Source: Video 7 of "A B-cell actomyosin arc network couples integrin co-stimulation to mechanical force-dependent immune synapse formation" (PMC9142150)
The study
The authors use super-resolution imaging of mouse primary B cells, which attach to surfaces carrying antigen-receptor ligand (anti-IgM) with or without the integrin ligand ICAM-1, and test what the actin cytoskeleton and myosin 2A do at the contact site (the immune synapse).

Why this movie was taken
It follows myosin 2A over time in the contact area. It is a magnified region of Video 6: a live primary B cell from a mouse with GFP knocked into the N-terminus of the myosin 2A heavy chain (M2A, green), expressing Td-Tomato-F-Tractin, an F-actin reporter (red), on glass coated with anti-IgM and ICAM-1. No inhibitor is stated. Single merged panel, TIRF-SIM at 37°C, so only the part of the cell near the glass is seen. Coloured arrowheads were added by the authors to mark selected M2A signals. Video 6 was taken every 3 s for 300 s; the printed clock, read as min:s, runs from 00:00 to 04:15 here. Scale bar 1 µm per the caption, but the matching still figure gives 3 µm, so scale is uncertain.

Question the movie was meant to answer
Where is myosin 2A seen relative to F-actin, and do its amount, position and arrangement change over time?

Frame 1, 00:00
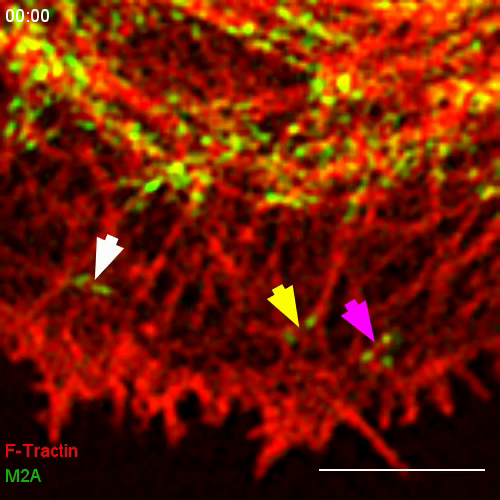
This is the contact face of a living B cell gripping a surface that mimics an antigen-presenting cell: anti-IgM engages its antigen receptors and ICAM-1 its integrin LFA-1. In such synapses, actin polymerising at the outer edge generally flows inward. Work on T cells suggests that formin-made linear filaments, rooted near the edge, cross the outer zone and are organised by myosin 2 into concentric arcs, which sweep receptor clusters toward the centre (PMC5560663). Myosin 2A works as short bipolar filaments, about 300 nm long (PMC7365473), with motor heads at both ends. Because GFP sits at the heads, one filament can appear as two spots. The movie asks where these filaments appear, and whether they move, multiply or reorganise.

The cell is already spread, with a ragged, spiky F-actin rim. Behind the rim lies a looser network crossed by roughly radial fibres, and further inward are dense, curving bundles that are probably the arcs. Myosin 2A is concentrated along and between these inner bundles and nearly absent from the rim. The few marked exceptions lie in the network between: two pairs of spots and a small cluster that may contain more than one filament. On the whole-cell movie's scale the paired spots sit about 0.3 µm apart, as expected for single bipolar filaments. One frame cannot show whether they formed there or where they are heading.

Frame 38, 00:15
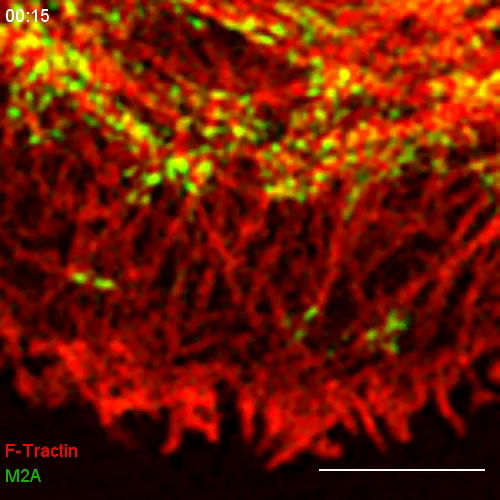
The isolated myosin 2A filaments are gaining signal where they sit, ahead of the arcs, so the network between rim and arcs looks like a place where filaments grow, not just one they cross. The leftmost pair brightens over 15 s yet remains two spots at similar spacing, as expected if more myosin joined one bipolar filament or a second filament stacked in register. Movement closer to the glass could also raise the TIRF signal. The three-spot cluster both brightens and fills in, so it has probably gained filaments.

The cluster also shifts clearly inward, while the two pairs barely move. Retrograde actin flow could carry it, though its own motors pulling on nearby fibres could contribute.

At the rim, F-actin spikes extend and vanish within seconds, showing rapid turnover where myosin 2A remains scarce. The inner myosin-rich bundles keep their overall position while individual spots rearrange, suggesting a persistent structure with changing parts.

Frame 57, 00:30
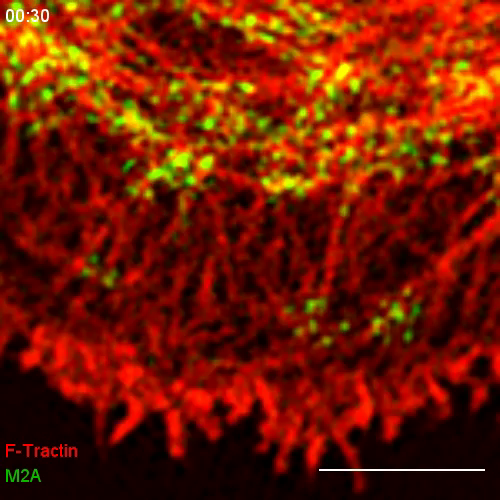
Myosin 2A ahead of the arcs is now spreading into groups of spots, so single filaments seem to be giving rise to several. The middle pair becomes a loose group of about half a dozen spots, some toward the neighbouring cluster, which itself opens into more separate spots. In fibroblasts, myosin 2 filaments multiply when stacks split and when new filaments assemble beside existing ones; either could be happening here, as could filaments entering the TIRF layer.

The left pair behaves differently: a third spot appears on its inner side by about 00:24, while the original two fade and lose their neat alignment. Splitting of a stack would do this, but so would myosin loss beside a new filament. The gain noted earlier was therefore not sustained at this site.

These groups have drifted only slightly inward and remain well short of the arcs, so local rearrangement outpaces transport over these 15 s. Rim spikes keep turning over, still with little myosin.

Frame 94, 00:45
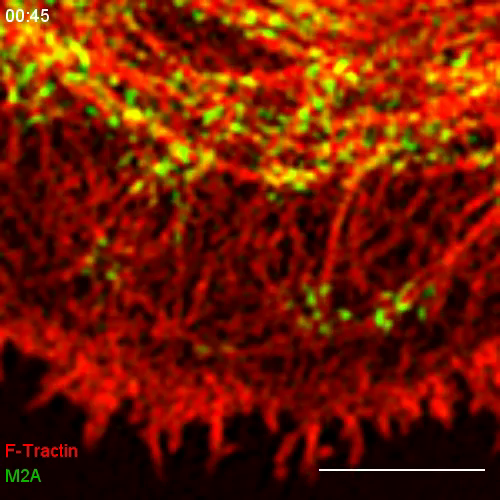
A new myosin 2A filament probably assembles just behind the rim, further out than any marked earlier. At 00:30 there is barely any signal there. By 00:33 a faint pair of spots emerges, and by 00:39 it is clear, with the spots lying side by side parallel to the cell edge. It holds its spacing while drifting slightly inward, as expected of one bipolar filament riding the actin network. Entry of a ready-made filament into the TIRF layer would look similar, but the gradual brightening in place favours growth.

The older groups are at later stages. The left one adds a fourth spot and spreads inward. The middle one stays a loose group, while the rightmost gathers into brighter spots near the end of an oblique actin bundle, perhaps aligning on it.

One radial fibre now visibly bends into the outermost arc, which supports arcs being built from such fibres, though one example cannot prove it.

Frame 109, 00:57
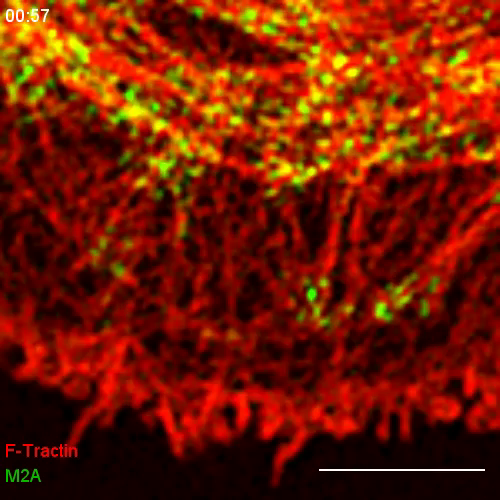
The newest myosin 2A filament is being carried inward on actin that is itself flowing away from the edge: the F-actin around it moves inward at nearly the same speed, as expected of retrograde flow fed by polymerisation at the rim. The pair shifts by about half its own spot spacing in 12 s, staying parallel to the edge. It does not brighten further, so its early growth has paused, at least within the TIRF layer. Meanwhile F-actin fills gaps between several rim spikes while the outline behind this filament stays roughly where it was, so protrusion there is about balanced by flow and spike loss, and myosin remains scarce.

The older groups move inward less than this pair. They may be more firmly tethered to actin or adhesions, or sit where flow is slower. In the middle group, one spot steadily becomes the brightest as its outlying neighbour fades, suggesting local redistribution, though the sources of the added myosin cannot be traced. The rightmost group still lies along its oblique bundle, supporting an association with linear actin. A second radial fibre becomes distinct beside the one joining the arc, but no marked group has reached the arcs.

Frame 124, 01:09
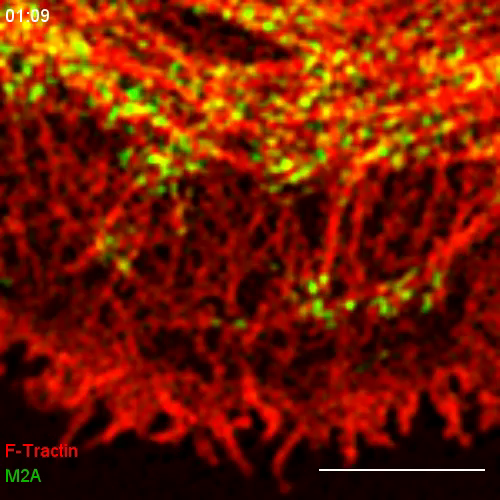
The newest myosin 2A filament keeps riding inward with the surrounding F-actin, again covering about half its spot spacing in 12 s, and it has started to gain myosin. Its total signal rises by roughly half, almost all of it in the spot nearer the middle group, while the two spots keep their spacing and stay parallel to the edge. This strengthens the reading of one bipolar filament carried by flow and fits a second filament beginning to add at one end, although closer contact with the glass could contribute. The older groups still move more slowly. Meanwhile the rim advances most beside the leftmost group, where F-actin fills in around a long spike, so protrusion and inward transport proceed together.

The middle and rightmost myosin groups now nearly join. Spots brighten in the gap between them, giving a broken chain roughly parallel to the edge. This could be an early stage of an arc, with myosin gathering and aligning actin, but no continuous curved bundle runs beneath it yet. The middle group's dominant spot has dimmed as its neighbours brightened, so that earlier concentration did not last.

Faint spots outward of the rightmost group may mark another filament starting, though they are barely detectable.

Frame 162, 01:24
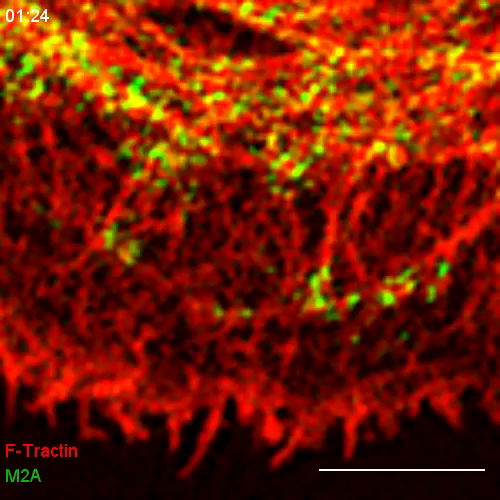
A second new myosin 2A filament now appears to form outward of the rightmost group, which strengthens the earlier tentative sighting. The barely detectable signal there persists, resolves by 01:18 into two spots set obliquely to the edge, and moves inward. By 01:24 only its inner spot is clear, so pairing has become uncertain; a separate spot appears outward of the middle group. Entry into the TIRF layer remains possible, but repeated appearance just behind the rim suggests that filaments often start there.

The earlier new filament keeps gaining myosin as it moves inward by somewhat under half its spacing: the spot that lagged before catches up, and the pair's total signal rises by roughly two-thirds in 15 s. The leftmost group compacts: its outer spots move closer to the inner ones, over stronger F-actin, perhaps through motor pulling.

The chain between the middle and rightmost groups persists. The middle group now stretches along the outer end of a radial fibre, and the right group still follows its oblique bundle, so both seem linked to linear actin. No continuous arc joins them yet. Rim spikes shorten and reform, still with little myosin.

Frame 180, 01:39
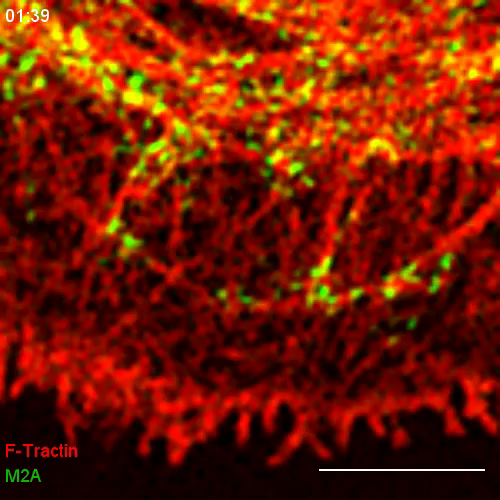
A curved actin bundle now seems to be assembling through the scattered myosin 2A groups, the strongest sign so far of an arc forming in the network ahead of the existing ones. By 01:33 an F-actin strand extends from the leftmost group toward the first new filament, and another runs from that filament to the middle group. With the oblique bundle beneath the right group, they trace a nearly continuous curve, thin and faint in places. Since the myosin was there first, it probably gathers and aligns existing filaments, though new polymerisation or actin moving closer to the glass could contribute.

The first new filament moves inward by more than half its spacing, about twice as fast as the F-actin immediately around it, so motor pulling along the new strands may be adding to the flow. By 01:36 weaker spots surround it and make a small cluster, so its myosin is still increasing. The leftmost group brightens and compacts at the end of a bundle leading to the inner arcs. The second new filament shows two oblique spots again, supporting its pairing. At the rim, neighbouring spikes merge into a broader protrusion, still with little myosin.

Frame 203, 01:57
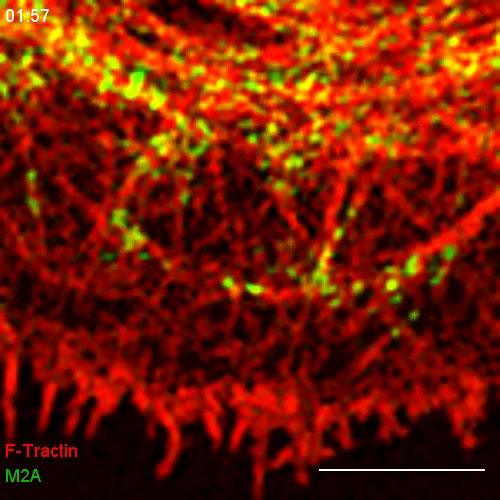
The first new myosin 2A filament is now clearly adding myosin as it travels: both spots brighten steadily from about 01:45 while their spacing barely changes and the pair moves inward by nearly half that spacing. The cluster noted at 01:39 has thus resolved back into a pair, more consistent with filaments stacking in register than splitting apart, although closer contact with the glass could contribute.

The second new filament keeps two oblique spots, and by 01:57 a straight F-actin fibre runs from near the rim to its outer spot, aligned with the pair. This supports myosin engaging linear actin rooted near the edge. In the middle group, myosin now dots a longer stretch of the radial fibre, by recruitment or movement along it.

The emerging arc persists but has not matured: its actin stays thin and broken beside the leftmost group. Another elongated myosin signal strengthens beyond that group. At the rim, the broad protrusion breaks up into separate long spikes, still with little myosin.

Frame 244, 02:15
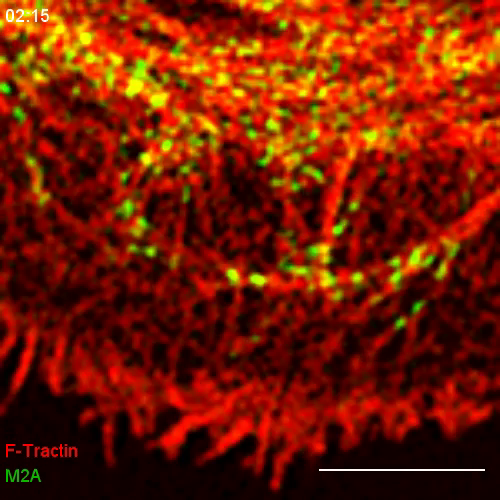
A third myosin 2A site is probably starting just behind the rim: a faint spot at 02:03 becomes two weak spots by 02:15, spaced like the earlier pairs, with a fainter one in line further inward. Its appearance resembles the previous two sites, although filaments entering the TIRF layer could look the same.

The second new filament, still aligned with its straight actin fibre, brightens by 02:15 and moves inward. The first also moves inward, but by only about a third of its spacing in 18 s. The F-actin around it now flows at about the same pace, roughly half as fast as just behind the rim, so slower flow in this zone is enough to explain the slowing; being embedded in the emerging arc is not needed, though it may add load. Actin beside the filament now links to the middle group, whose myosin spreads sideways from the radial fibre's outer end. Together with the right group on its oblique bundle, they form a more continuous curve. The leftmost group loosens into separate spots over weak actin, so the arc is maturing unevenly.

At the rim, some spikes shorten while others tilt sideways and merge near their bases, still with little myosin.

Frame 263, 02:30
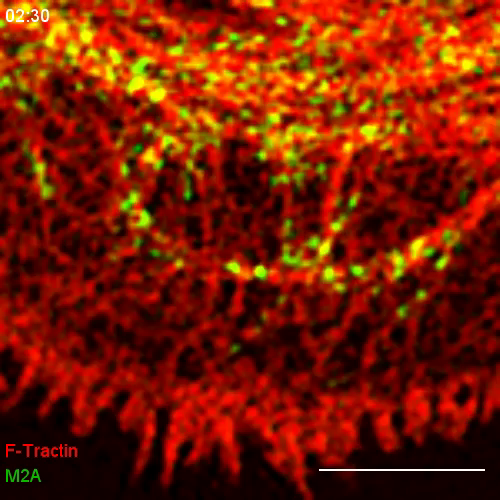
The emerging arc is becoming a more continuous myosin 2A chain. By 02:27, a spot sharpens in the gap between the leftmost group and the first new filament, where actin remains thin, so recruitment or assembly is probably filling the weakest stretch. The first filament keeps its bright pair and again moves inward by about a third of its spacing. A short fibre reaching it from the rim side thickens, consistent with radial actin feeding the curve.

In the middle group, two spots stay on the curve while others lie further inward along neighbouring radial fibres, perhaps through motor movement or new recruitment there. Not all its myosin is therefore entering the arc.

The second new filament moves inward by about half its spacing but dims, so its brightening was not sustained. The third site becomes weak spots strung along an oblique line, leaving its identity as one bipolar filament uncertain. At the rim, slanting spikes give way to straighter ones and gaps fill between their bases, still almost without myosin.

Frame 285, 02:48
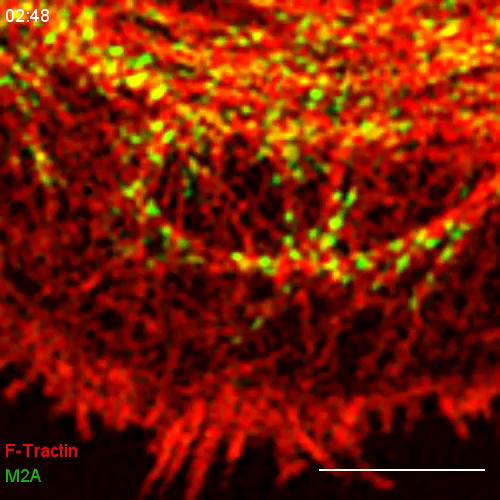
The emerging arc is now moving inward as one connected myosin 2A chain. Its outermost stretch, including the first new filament, shifts by about a third of that filament's spot spacing in 18 s, and the right group moves at nearly the same pace. The formerly weak left stretch fills with spots leading to the leftmost group, although actin there remains thin.

The first filament probably gains a partner. From about 02:39 each bright spot develops a companion on its rim side, giving two roughly parallel pairs. This fits a new filament aligning in register or a stack splitting sideways, which one-colour head labelling cannot separate. The right group likewise spreads into two rough rows along its bundle. Myosin also strengthens on the radial fibre behind the middle group, so that route stays engaged.

The second new filament moves inward, still weak, toward the right group's outer row. The third site persists as a faint oblique row and drifts inward, making a passing fluctuation less likely; its two outer spots are easiest to follow, while its innermost spot, nearest the arc, brightens around 02:42. At the rim, long parallel spikes extend in the middle while the edge outward of the right group retracts, both with little myosin.

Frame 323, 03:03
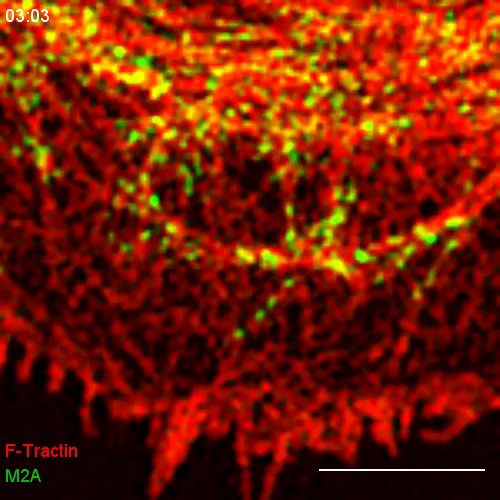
The third site is becoming a short file of myosin 2A filaments on what looks like one linear actin fibre. The weak spots of its oblique row all brighten, together roughly doubling in signal over 15 s, and by 03:03 four distinct, similarly bright spots reach from near the emerging arc toward the rim. An actin strand continues the line toward a thick rim spike. The spots could be two bipolar filaments end to end: the outer and inner pairs each match earlier pair spacings, though head labelling cannot prove which spots belong together. The row moves inward by only about a quarter of one pair's spacing as it brightens, so recruitment or assembly probably outpaces flow here.

The arc also tightens. The first filament's companions close up into two broad signals, and myosin in the right group concentrates on its bundle while the outer row weakens. This fits contraction drawing filaments together. The left stretch drifts inward but remains short of actin. Rim spikes fuse into that thick spike, the left edge retracts, and the edge outward of the right group re-extends, still with little myosin.

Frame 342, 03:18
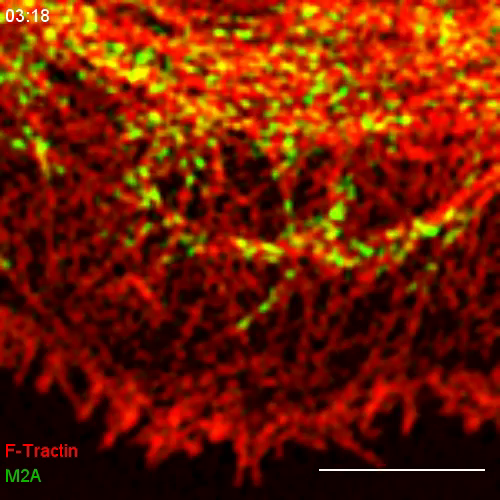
The third site now behaves as a stable file of myosin 2A filaments. Its outer two spots gain roughly a third more signal, while the inner two fluctuate without net gain, and by 03:18 the spots look more joined while holding nearly the same order and length. Myosin is therefore probably still being added, mainly at the end nearer the rim. The file and the emerging arc both move inward by roughly a third of one pair's spacing, so the gap between them barely closes. Shared retrograde flow explains this better than the file walking or being reeled into the arc. The actin strand from the file to the rim fades after 03:06 as the thick spike shortens and breaks up, so the file does not visibly depend on that link.

Arc actin becomes patchier in the middle group, while myosin there persists and rearranges, so the arc is still remodelling. A faint pair outward of the right group dims along its radial fibre. Straight fibres still run from that part of the rim, where myosin remains scarce.

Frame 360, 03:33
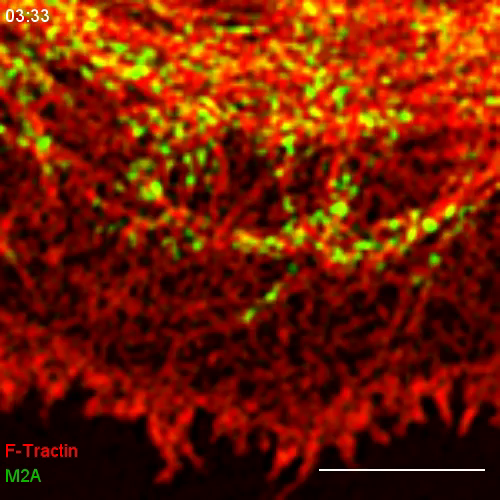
The file of myosin 2A filaments is still carried inward with the emerging arc, and it has stopped growing. It moves by roughly a third of one pair's spacing, as does the nearby arc, so the gap still barely closes and shared retrograde flow remains the best explanation. Its outer three spots stay bright and in order, the middle two nearly joined. The innermost fades by 03:27 and is only weakly back by 03:33, perhaps from partial myosin loss, weaker attachment to actin or lifting from the glass.

The faint pair outward of the right group recovers as it travels inward. Its inner spot becomes bright and compact, so the earlier dimming was not disassembly.

Actin strengthens beside the leftmost group, and a strand now leads from it toward the myosin further along the edge, suggesting that the arc is extending. The right bundle shows two strands with separate myosin spots, so bundling remains incomplete. New long spikes replace earlier ones at the rim, still with little myosin.

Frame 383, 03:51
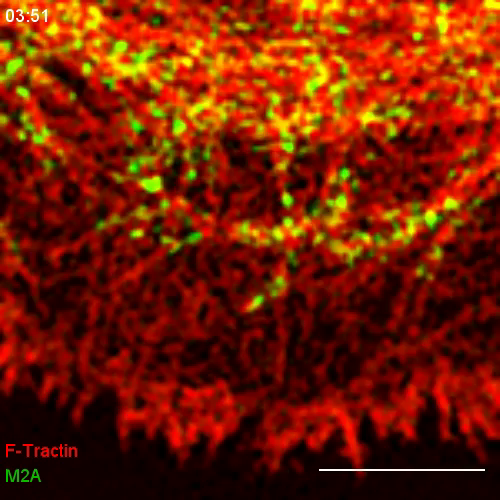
The weakest stretch of the emerging arc is now being joined by a linear actin fibre. From about 03:45 a straight F-actin strand becomes distinct, running obliquely from the network behind the rim to the myosin 2A spots beside the leftmost group. Those spots cluster at its inner end, and the spots beyond them line up along a second, fainter strand. Since myosin was already there, it may be capturing and aligning the fibre, although the strand could also have flowed in or moved closer to the glass.

The file of filaments begins to contract. It shortens by about a seventh as its outermost spot catches up with the inner ones, and both ends move inward faster than the arc, by half to two-thirds of one pair's spacing against about a third. Shared flow still carries both, but motor pulling along the file is a likely addition. The file also regains some myosin signal. The pair outward of the right group becomes dimmer and more even, so its recovery was not sustained.

Behind the arc, myosin forms a clearer row along a radial fibre bridging to the inner arcs. At the rim, long spikes shorten while broader protrusions replace them, still with little myosin.

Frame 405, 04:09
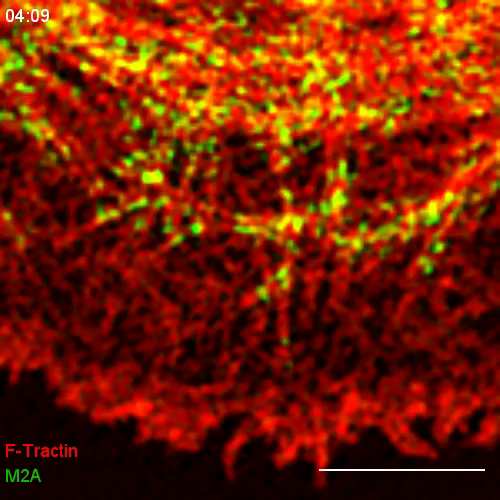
A fourth myosin 2A site is probably starting just behind the rim, this time on a linear actin fibre that was visible first. The radial F-actin fibre running outward from near the file becomes more distinct from 03:54. Faint myosin appears on its outer part by about 04:00, and by 04:09 two weak spots lie along the fibre, perpendicular to the edge. Recruitment onto an existing formin-type fibre fits well, though the spots may not be one filament, and entry into the TIRF layer remains possible.

The file shortens only slightly more, and it moves inward at nearly the arc's pace, so the gap between them now hardly closes and its faster approach was not sustained. Its myosin signal still rises overall, because the spots on the radial fibre strengthen even as the outer one dims at the end. The second new filament, outward of the right group, also brightens clearly, its outer spot most, so myosin joins filaments that have nearly reached the arc.

Beside the leftmost group, the straight strand seen at 03:51 fades, so that link did not last. The second strand strengthens instead, with a clearer myosin row along it. At the rim, spikes still turn over, with the left edge becoming smoother, and myosin stays scarce.

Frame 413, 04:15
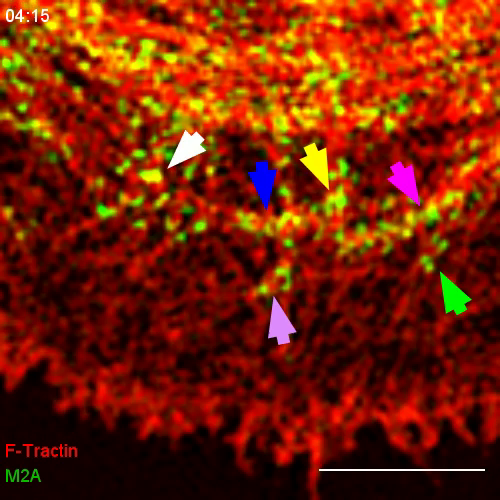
The myosin 2A filaments marked along the cell's edge now sit in or beside one actomyosin arc, so the movie ends with an arc probably assembling from filaments that appeared separately. The first new filament and the middle and right groups lie along a nearly continuous curve. A darker gap, crossed by radial fibres carrying myosin, still separates it from the older inner arcs, so any merger is not seen.

Remodelling continues. The file gathers into a hooked cluster on its radial fibre, perhaps through motor pulling, but barely closes on the arc in these 6 s. The second new filament remains two spots beside the right bundle. The row near the leftmost group breaks into spots as its strand fades, so that end remains the least organised.

The fourth site is now doubtful: its outer spot is gone by 04:12, and the authors' marker then covers the inner one. A rim spike lengthens and the left edge becomes jagged again, still with little myosin.

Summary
Where this B cell grips anti-IgM and ICAM-1, F-actin turns over rapidly in rim spikes, while bipolar myosin 2A filaments gather behind the rim and are carried inward. At 00:00, myosin is concentrated on dense inner arcs; only two pairs and one small cluster are marked ahead of them. By 00:30 these have spread into multi-spot groups, probably through new assembly or splitting. New sites appear closer to the rim from about 00:33 (first), 01:12–01:18 (second) and 02:03–02:15 (third, a weak oblique row that brightens into a file by 03:03). They move inward, and the first gains myosin from about 01:00, most steeply after 01:45. A thin curved actin strand links several groups by about 01:33–01:39. Beside the leftmost group it soon weakens again, but from the first new filament to the right group it persists, and by 02:15–02:48 the myosin moves inward as one chain. By 04:15 an actomyosin arc probably exists, patchiest around the first marked pair's group. The older arcs also advance, at about half the speed, so the gap narrows by roughly a third but never closes. F-actin itself flows inward throughout, at about the speed of the myosin over most of the movie, so flow is the main carrier. Motor pulling probably adds to it at times; forces were not measured.

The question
Partly answered. Its descriptive part is clear: myosin 2A is scarce in the actin-rich rim throughout, sparse in the network behind it, and dense along inner bundles. Amount, position and arrangement all change. Single pairs and small clusters (00:00) become larger groups (00:57), new pairs appear nearer the rim (00:57, 02:15), and all move inward. By 02:15–03:18 myosin dots a curved bundle and radial fibres, and at 04:15 the marked groups lie in or beside that arc. What stays open is mechanism: the frames cannot separate assembly from entry into the TIRF layer, splitting from neighbouring assembly, or motor-driven flow from polymerisation-driven flow. Only one region of one cell is shown, and absolute sizes are uncertain because the stated scale bars disagree; the whole-cell movie's scale makes the bar about 2 µm and puts paired spots about 0.3 µm apart, as expected for one bipolar filament.

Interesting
1. Myosin groups appear before a curved actin strand joins them (00:57 versus 01:33–01:39). Myosin may organise the arc rather than merely load onto it. Moderate confidence. Test: inactivate myosin locally, or add para-nitroblebbistatin before the strand forms, and track whether the arc still appears.

2. The first new filament slows from about half its spot spacing per 12 s (00:57–01:09) to about a third per 18 s (by 02:15). The F-actin around it slows too, to roughly half its speed near the rim, and this zone was already slow before the arc formed. Slower flow further inward therefore probably explains the change, as between the outer and arc zones of T-cell synapses, which flow at different rates (PMC5560663). The exception is 01:24–01:39, when the filament moves about twice as fast as nearby actin while the strand forms. Slowing and its match to actin fairly sure; pulling uncertain. Test: track actin speckles beside filaments with and without myosin inhibition.

3. The third site becomes a four-spot file on one linear fibre (03:03–03:18), then shortens by about a quarter, mostly between 03:33 and 03:51, while gaining myosin, and hooks (04:09–04:15). Formin-made fibres may recruit myosin in series, and the file may then contract. Moderate confidence in the shortening, low in its cause. Test: label heads and tails in two colours, and delete mDia1.

